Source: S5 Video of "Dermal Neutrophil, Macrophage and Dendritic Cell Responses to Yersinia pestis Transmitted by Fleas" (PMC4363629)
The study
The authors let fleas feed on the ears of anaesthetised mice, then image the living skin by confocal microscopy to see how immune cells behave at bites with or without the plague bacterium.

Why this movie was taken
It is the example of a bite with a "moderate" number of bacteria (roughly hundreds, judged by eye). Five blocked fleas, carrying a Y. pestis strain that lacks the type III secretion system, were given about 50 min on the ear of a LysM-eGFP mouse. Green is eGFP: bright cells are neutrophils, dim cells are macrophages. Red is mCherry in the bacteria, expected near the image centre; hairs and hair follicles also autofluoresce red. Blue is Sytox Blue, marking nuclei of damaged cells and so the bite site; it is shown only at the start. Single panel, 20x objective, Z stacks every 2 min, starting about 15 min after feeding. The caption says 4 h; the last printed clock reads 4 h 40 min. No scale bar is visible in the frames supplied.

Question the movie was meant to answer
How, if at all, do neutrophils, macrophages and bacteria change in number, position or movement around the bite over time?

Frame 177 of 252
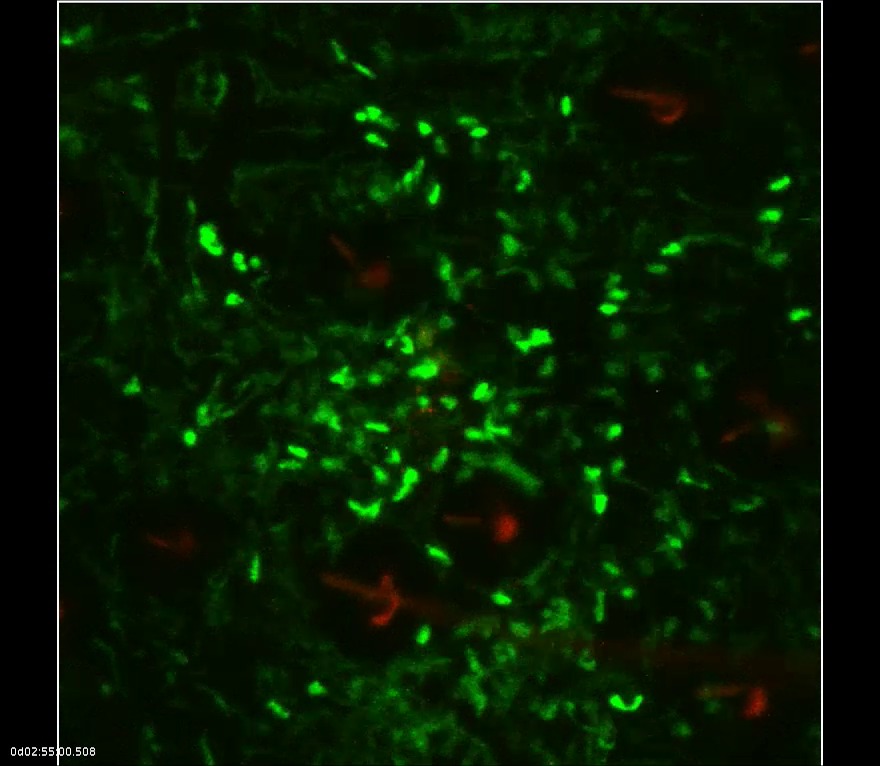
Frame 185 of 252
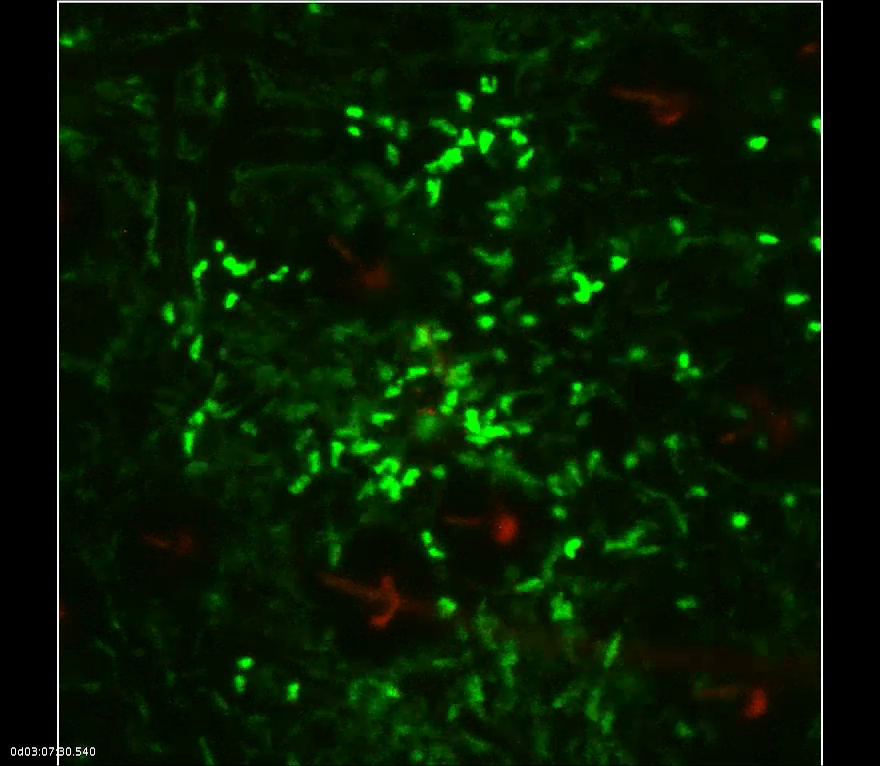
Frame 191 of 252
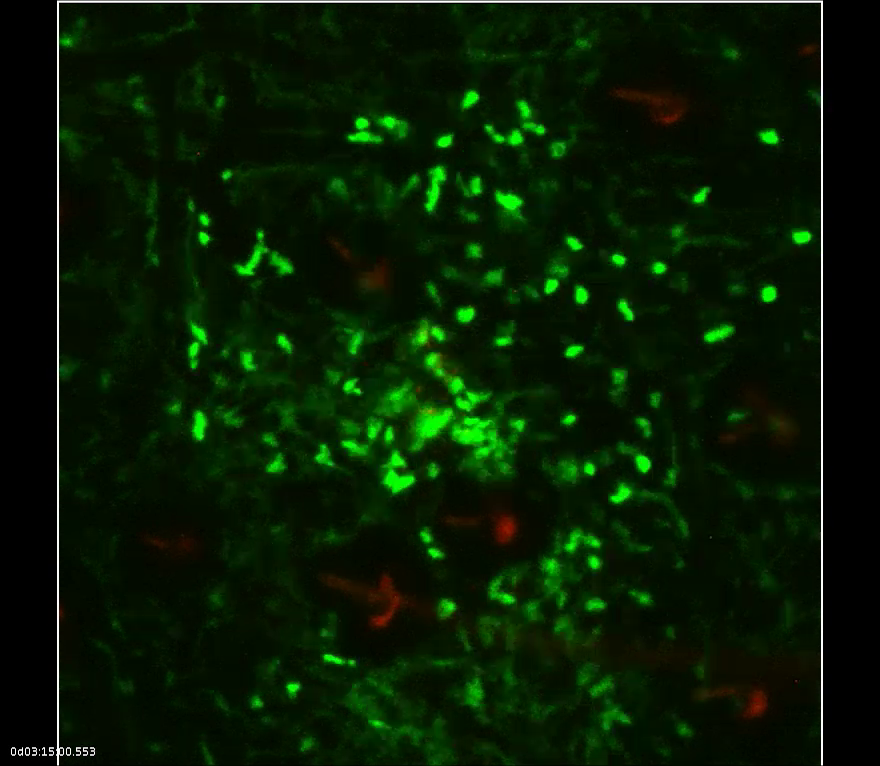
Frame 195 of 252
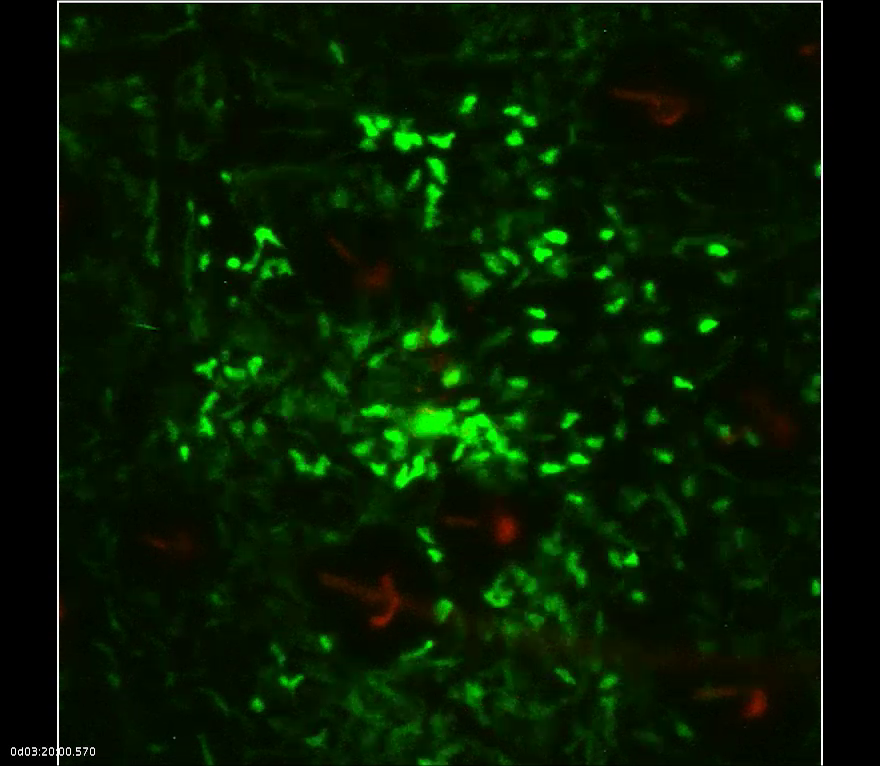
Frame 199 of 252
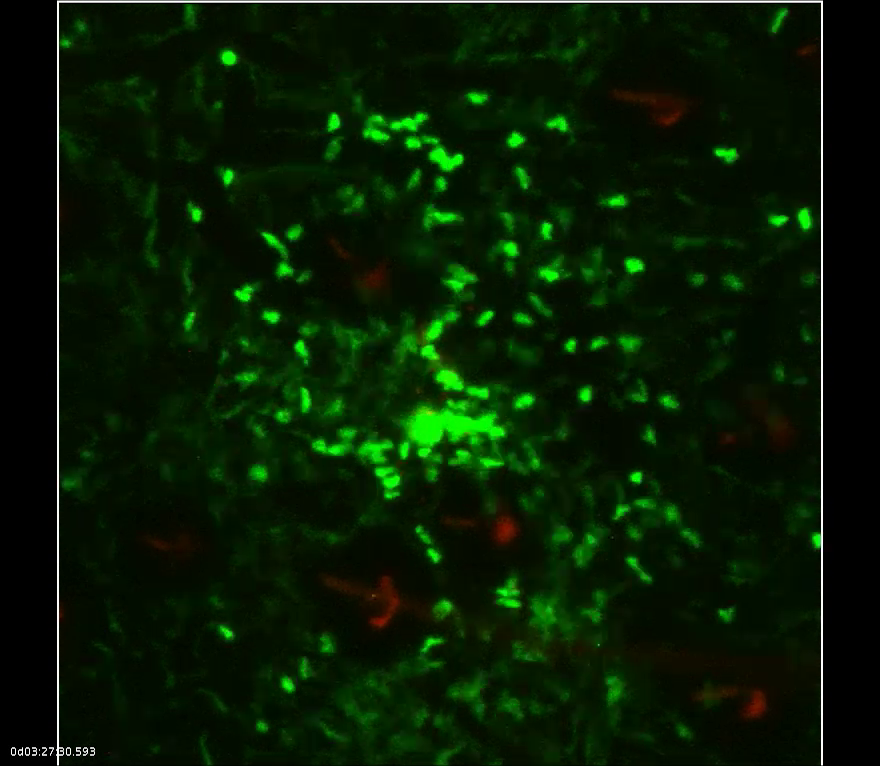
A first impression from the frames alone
A diffuse eGFP patch precedes the swarm core at the same spot. Frames: at 3 h 07-3 h 10 min a soft-edged eGFP patch sits beside the lower mCherry specks (frames 185, 187), unlike the sharp neutrophils around it; by 3 h 15-3 h 20 min the brightest part of the core occupies that place (frames 191-195). Established knowledge: death of one or a few pioneer neutrophils can trigger swarm growth in other wounds. Inference: the haze could be a dying cell spilling eGFP, a macrophage that has taken up neutrophil material, or a swarm starting deeper and rising into view.

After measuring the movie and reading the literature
Blurred green patch precedes a neutrophil cluster
At one plague-carrying flea bite, a soft green patch appears just below a clump of bacteria about 10 min before a dense cluster of neutrophils fills the same spot; it brightens as out-of-focus arriving cells would, but whether it is that, a macrophage or a dying cell was not tested.

Two tests that would settle this, optical slices and a death dye at 3 h, are not in the file. What follows is one event in one movie.

A neutrophil swarm needs a starting point. The first reader saw a hazy green patch where this bite's swarm later became densest, and wondered whether a dying cell had spilled its label there.

The patch is real. A smooth blob appears at 3 h 05 min just under the brightest bacterial streak. Its edges are about half as steep as those of compact bright cells (0.067-0.090 against a median of 0.151). Mean green is at background until 2 h 55 min, climbs from 77 to 219 between 3 h 05 and 3 h 15 min, dips once to 199, then saturates with the core on top. Landmarks shift less than a pixel and keep their brightness. Of 40 soft sites followed in this film, 1 of 40 became persistently bright, and it was this one. So the patch does mark the young core; it is not a random smudge.

Its cause is untested. A single leaking cell should fade, whereas this signal grows 3.5-fold, and dim, resolved cells occupy the spot one time point earlier. Sharp neutrophils from the same film, blurred in pairs, reproduce the patch at frame 186 and nearly at 188. The simplest reading is that it is the core's own first cells, deep or overlapping.

Some measurements point the other way. No blur setting tried reproduces the first, largest and faintest frame, 184. Green falls from 64 to 45 just as the resolved cells give way to haze, across a skipped time point. Frame 186 is the softest of 49 detections. A lysed pioneer later covered by new cells, or a newly arrived macrophage, would also fit.

A haze is not needed for a core. In S3, with no visible bacteria, a sharp, round, bright cell occupies the future core in 37 of 37 samples before the core fills in. In S7, neutrophils gather on a dim bacteria-bearing patch present from the start. The haze repeats in 0 of 1 clearly testable movie.

The paper scores and shows the final aggregate (Figs 2 and 4); I found no mention of the haze. The nearest opened paper, PMC8298094, already describes swarms growing from a pioneer that excludes death dye beforehand, and PMC7372224 finds few dying cells within clusters. What is left is the timing of one cluster's first visible signal beside bacteria, not a mechanism.

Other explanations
1. A macrophage newly arrived or loaded with neutrophil material (about 17%). For: dim cells are macrophages in this mouse, and in S7 the cluster forms on a dim bacteria-bearing patch. Against: the spot is at background (34-36) until frame 178; red in the disk stays at 9-12, so no visible bacterial uptake; brightness passes the dim range in 5-10 min. No macrophage marker, so untested.

2. A pioneer neutrophil dies and spills eGFP (about 15%). For: resolved cells give way to a haze with a drop from 64 to 45 across the skipped time point, and frame 184, the largest and faintest, is the one blur does not fit; pioneer content release is described elsewhere. Against: later brightening; cells simply leaving would give the same dip; no death dye shown at this time. New cells arriving over a lysed one would also brighten, so this is not excluded.

3. Focus jump, drift, bleed-through or display artefact (about 3%). Against: landmarks stable, under 1 px shift, red flat while green rises.

4. Chance overlap between an unrelated soft blob and the later core (about 5%). For: one event; a nearby soft patch at (397, 396) flickered at frames 184-194 and fell to about 40. Against: 1 of 40 sites rose and stayed bright, and it was this one.

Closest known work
PMC8298094 (opened) is nearest: zebrafish tail wounds. Same: a swarm develops around one focus and early cells release contents. Differs: the pioneer is round, non-motile and excluded propidium iodide before swarming; released material forms balloons and debris. S3 here resembles that round pioneer; the S5 haze does not. Its introduction says dye uptake and content expulsion by pioneers precede swarming in murine models, citing Uderhardt 2019, and that pioneer arrest and death correlate with onset, citing Lammermann 2013 and Ng 2011 among others (those not opened).

PMC7372224 (opened): zebrafish wounds. Same: cluster growth at a damaged core. Differs: calcium signals on contact with necrotic tissue or other neutrophils; the share of dying cells within clusters was low and they tended to be ejected.

PMC7660907 (not opened; abstract only): sand-fly Leishmania bites, macrophages and neutrophils.

PMC4363629 (source, opened): final aggregates only.

Left as new: only the timing of one core's first visible signal beside bacteria at a flea bite; no mechanism.

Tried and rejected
Focus jump or drift as cause: landmarks stable. Matching S7 into S5 for a sixfold view: correlation peaks 0.43-0.56 at scattered positions, no match established, so S7 is treated as another site. A persistence filter without a softness criterion gave too many events, with its output cut off, and was replaced. Patch centroids at frames 184-188 were contaminated by neighbours. My first draft leaned on soft blobs being common; following all 40 showed this one behaved differently, so that argument is withdrawn. The first blur run had used too narrow a range of settings; the wider run fits frame 186, nearly fits 188 and fails at 184. Blur is modelled as Gaussian. The S3 seed count uses the brightest pixel in a fixed box, so identity of the cell over time is inferred, and samples after frame 192 lie within the growing core. S3 gave few soft detections (5).

